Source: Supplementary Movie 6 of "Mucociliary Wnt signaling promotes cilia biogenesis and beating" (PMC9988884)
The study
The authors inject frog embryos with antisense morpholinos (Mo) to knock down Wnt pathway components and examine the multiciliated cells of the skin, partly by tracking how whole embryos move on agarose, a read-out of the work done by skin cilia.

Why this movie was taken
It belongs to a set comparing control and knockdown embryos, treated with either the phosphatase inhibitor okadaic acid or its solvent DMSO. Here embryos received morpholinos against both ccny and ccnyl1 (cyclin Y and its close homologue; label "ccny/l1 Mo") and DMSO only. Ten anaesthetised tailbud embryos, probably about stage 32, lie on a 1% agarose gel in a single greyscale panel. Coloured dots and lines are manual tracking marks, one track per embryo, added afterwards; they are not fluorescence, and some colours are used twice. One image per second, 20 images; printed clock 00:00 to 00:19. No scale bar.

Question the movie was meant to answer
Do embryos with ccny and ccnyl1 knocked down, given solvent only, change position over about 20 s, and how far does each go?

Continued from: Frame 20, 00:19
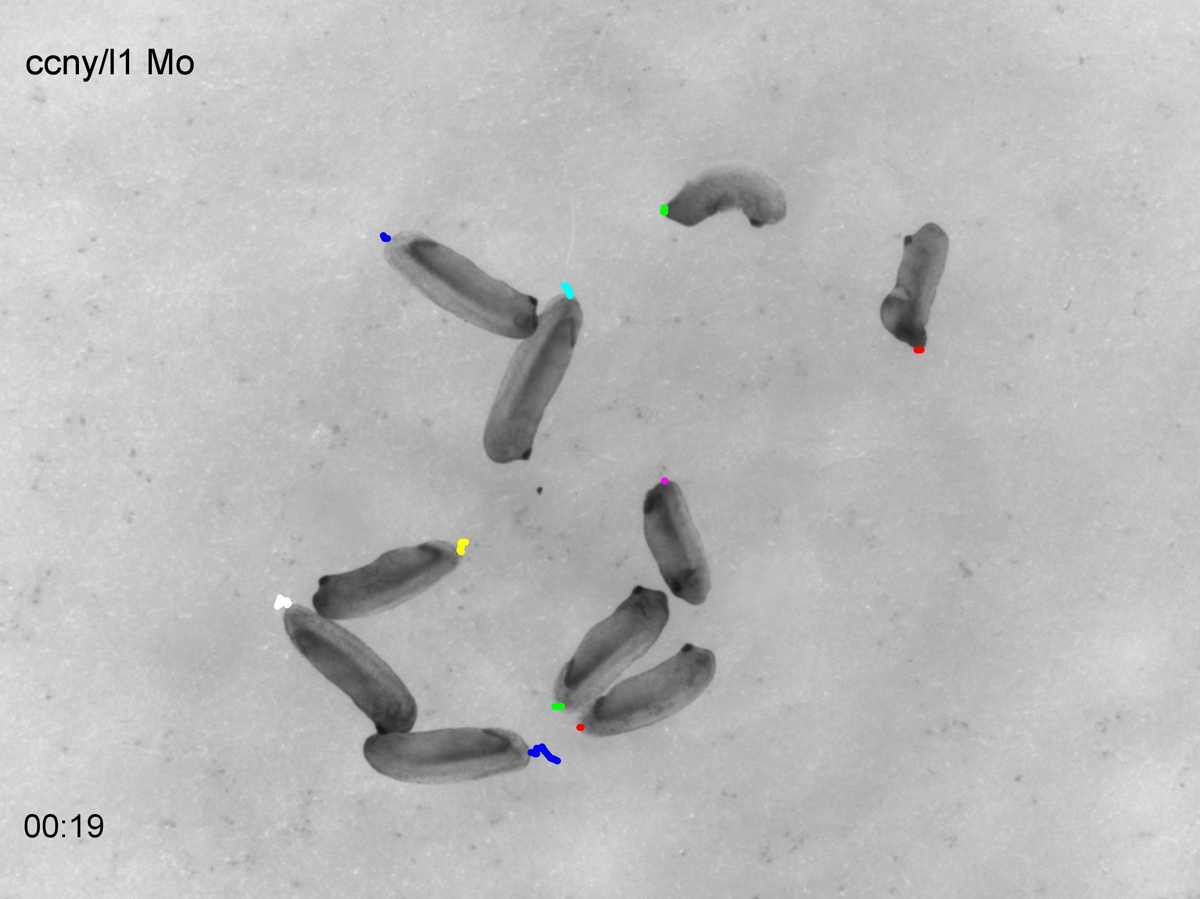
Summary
In Xenopus skin, multiciliated cells beat their cilia, normally from head to tail, pushing fluid backward and gliding the embryo head first. Cyclin Y and its homologue are known from other work to support Wnt co-receptor phosphorylation (PMC4874687); here both are targeted, and whole-embryo movement stands in for ciliary work that cannot be seen directly.

Only the lowermost embryo glided clearly from the start. It advanced 6–7% of its length by 00:03, another 3% by 00:06, crept until about 00:18 and was almost still at 00:19, a total of about a sixth of a body length. It first slid along the head of its neighbour, then the two heads moved as if stuck: the neighbour turned by about 10 degrees up to 00:16, its head tip shifting by about a sixth of its length while its tail stayed nearly fixed. The embryo above that neighbour's tail sped up after 00:16 and reached about 6%. Three others crept 3–6% head first, one also turning by about 5 degrees early on, and four, including both misshapen embryos, did not advance. Propulsion is thus weak but not absent; faulty cilia, drag or adhesion could each limit it.

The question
The movie answers this clearly as a description. Most knockdown embryos given solvent only barely change position in 19 s: one advances about a sixth of its length, one mainly pivots about its tail as its head is carried sideways, four creep about 3–6% and four make no advance. The small creeps are real, because the still embryos and the gel stay fixed in the same frames, but some hand-placed marks miss them. Without a scale bar, distances are relative to body length. In the study's companion movies, tails of control-morpholino embryos travel half a body length to more than two, about one typically, whereas with okadaic acid about four of ten knockdown embryos travel more than half. The contrast ties weak gliding to the knockdown and suggests phosphatase inhibition restores it in part, though these are single groups and cannot exclude differences in adhesion.

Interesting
First, the creeps are head first in embryos facing different ways, as comparing 00:00 with 00:19 shows. A shared drift of fluid or stage would move them all one way, so some head-to-tail ciliary polarity probably survives. Confidence is moderate, because shifts are small. In the study's high-speed clips, cilia of one knockdown embryo still beat, mostly near 7–9 times per second against about 16–18 in the control clip, which fits weak rather than absent thrust. Bead flow over the skin would test direction.

Second, the glider slows within seconds (00:00 to 00:06), just as its head stops sliding and locks to its neighbour. Added load from the contact, a thinning fluid film or mucus drag seems likelier than cilia failing that fast, but confidence is low. Control embryos touching at the head keep gliding, so contact alone need not stop a strong beat. Filming isolated embryos in deeper medium would separate thrust from resistance.

Third, the joined heads turn both bodies in opposite directions (00:03 to 00:15), and the turn stops as a third embryo presses on the neighbour's tail (after 00:16). Cement-gland or skin mucus may couple them. Confidence is high for coupling and low for mucus, and which embryo drives the turn is unknown. Separating embryos or removing cement glands would test it; if coupling matters, crowded assays could misjudge each embryo's own propulsion.

